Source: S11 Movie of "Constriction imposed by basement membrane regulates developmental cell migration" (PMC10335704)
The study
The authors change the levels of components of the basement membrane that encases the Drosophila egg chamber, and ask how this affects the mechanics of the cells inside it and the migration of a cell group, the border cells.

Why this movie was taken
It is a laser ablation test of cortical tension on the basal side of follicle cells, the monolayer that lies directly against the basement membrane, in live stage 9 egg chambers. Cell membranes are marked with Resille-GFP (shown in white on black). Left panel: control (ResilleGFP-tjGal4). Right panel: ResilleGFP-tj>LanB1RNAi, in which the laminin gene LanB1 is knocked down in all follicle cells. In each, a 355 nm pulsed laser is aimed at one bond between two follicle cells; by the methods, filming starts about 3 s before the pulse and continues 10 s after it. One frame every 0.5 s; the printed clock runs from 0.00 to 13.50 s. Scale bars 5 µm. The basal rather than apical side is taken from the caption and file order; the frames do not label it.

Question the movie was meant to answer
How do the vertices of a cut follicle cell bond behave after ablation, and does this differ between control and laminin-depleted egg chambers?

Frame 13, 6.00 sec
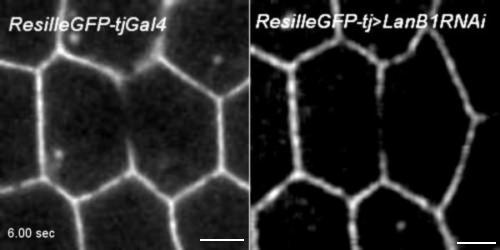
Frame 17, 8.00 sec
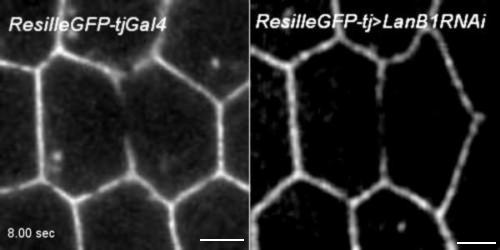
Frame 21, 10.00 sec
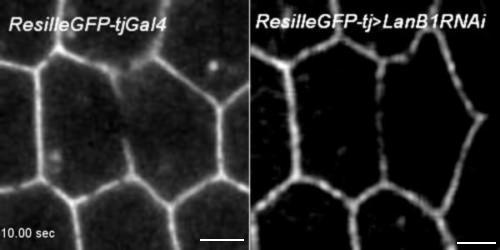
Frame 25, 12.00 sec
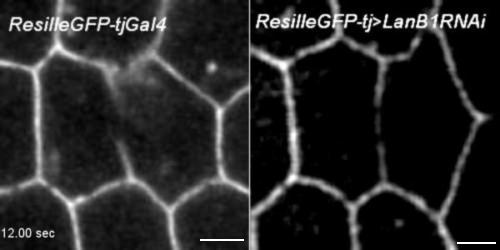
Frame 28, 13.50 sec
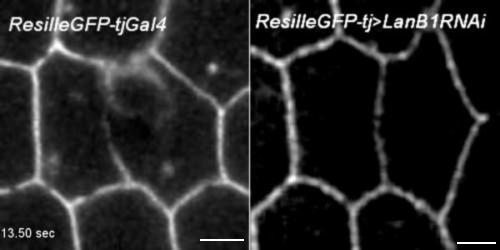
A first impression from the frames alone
A ring-like membrane structure forms about 6 s after the pulse, not at the pulse. Seen: diffuse Resille-GFP appears beside the upper vertex from about 9.50 s, spreads by 12.00 s, and becomes a rounded outline 4-5 µm across with a dark interior by 13.50 s. Nothing similar forms in the knockdown. Established: laser cavitation bubbles normally form and collapse far faster than this. Inference: the delay favours a slow process, such as a bleb where cortex detached, a fluid-filled blister, a membrane fold at the damaged corner, or basal detachment from the matrix. It occurs in the cell that recoiled fast, so it may need higher cortical tension or pressure. A persistent gas bubble or a lateral membrane tilting into focus remains possible.

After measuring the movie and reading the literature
Late membrane ring beside one laser-cut cell corner
In one of seven filmed laser cuts, a faint membrane haze appeared beside the damaged cell corner about five seconds after the cut and opened within another five seconds into an outline about 6 by 5 micrometres, which may be a bleb or fluid blister, though a shift in focus was not excluded.

The cause of this event cannot be tested with the released movies: there is no z-stack, fluid dye, cortex marker or repeat basal cut. What follows concerns one event, a ring in 1 of 7 cuts viewed, and 1 of 4 in follicle cells.

Cutting one border between two follicle cells is meant to show how fast its ends spring apart. In the control panel something else happens later. The pulse falls between frames 7 and 8. For about five seconds the area beneath the upper end of the cut border stays dark and flat. From frame 18 (8.5 s) signal rises there, nearly doubling by 12 s, while other parts of the cell and its neighbours show no such rise. The signal is first a filled disc; from frame 25 its centre empties, leaving an outline about 6.4 by 4.5-5 µm. An area just below turns darker than cytoplasm, and the remnant of the cut border bows away. The first reader's observation is therefore right, with a slightly larger size.

What it is remains inference. A disc that becomes a ring is what a dome shows as it crosses a single focal plane. It lies at a corner whose adjoining border has a gap before the haze, although movement of the corner exaggerates the measured loss. A bleb or fluid blister inflating at injured membrane is the most economical reading. Bleb formation takes about 10-20 s, wounds admit calcium over seconds, and calcium can enlarge blebs.

Several measurements count against it. A spot in a neighbouring cell brightens from frame 13, before the haze; edge sharpness falls; distant borders dim by about 15%. Existing membrane drifting into focus is thus a serious rival, although distant borders do not widen in step with the ring. A gas bubble is less likely, because leftover bubbles are there at once and dissolve.

A role for tension or laminin is not supported. The apical control has no ring, and the only faint echo, a haze without an outline, is in a laminin-depleted apical cut. Clipped backgrounds make absence weak evidence.

The figure for this experiment, Fig 5, stops at 0.5 s and plots recoil only. Searched passages of text and letters do not mention the event. The nearest paper opened, on integrins in the same tissue with a similar cut, does not mention it in the passages read. I judge it a real, unreported, single event, probably an ordinary wound bleb or blister.

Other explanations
1. Existing membrane (lateral wall, basal fold, internal organelle) entering focus as the corner tilts or tissue shifts in z, about 30%. For: the spot brightens from frame 13, before the haze; edge sharpness falls from 31 to 26.7; remote bonds dim about 15% and bonds slide 5-8 px. Against: remote bond width shows no late step (6.1-7.8 px); no comparable haze in other cells; a rounded outline forms in about 2 s. Not excluded.
2. Gas bubble, about 7%. For: dark area; residual bubbles of 1-10 µm last on average 2 s in DMEM and 26 s in PBS-BSA. Against: those are present from the pulse and dissolve; here nothing is visible for about 5 s. Cavitation itself lasts microseconds.
3. Membrane repair patch or vesicle fusion, about 4%. For: seconds delay at the wound. Against: a 6 µm hollow outline is not expected.
4. Splice, compression or display artefact, about 1%: frame differences are smooth apart from the cut, and the change is local.

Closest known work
Nearest: PMC7263567 (opened by keyword): basal 355 nm cuts of stage 9 follicle cells with Resille-GFP, followed 10-15 s. Same tissue and assay; the passages read report recoil and no ring. Its movies were not viewed, so rings there are possible.
PMC8476025 (opened): pulsed-laser wounds in fly pupal epithelium; cavitation in microseconds, membrane microtears, calcium entry over seconds, delayed lysis by 90 s. Same type of injury with delayed damage; larger wounds, no bleb in the passages read.
PMC5709380 (opened): blebs from a weakened cortex patch, about 10-20 s; isolated cells.
PMC7817837 (opened): calcium influx enlarges and prolongs blebs; carcinoma cells.
PMC9643501 (opened): lasting gas bubbles after femtosecond breakdown, present from the start.
PMC10514509 (opened): no match.
Ten title-and-abstract searches gave no direct match. What is left as new: one example of a delayed ring at a cut follicle cell corner.

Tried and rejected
Tension or laminin dependence: unsupported, 1 event in 7 cuts and none in the S12 control. Whole-field defocus: not fully rejected; remote bond width shows no late step, but sharpness, remote brightness and one spot change. Late surge in recoil due to the ring: lower vertex at 170, 174, 176, 181, 182 px in frames 9, 15, 21, 27, 28, a small late quickening, and the upper vertex becomes ill-defined, so no claim. Knockdown panel at gain 4: no ring, but background clipped to black.

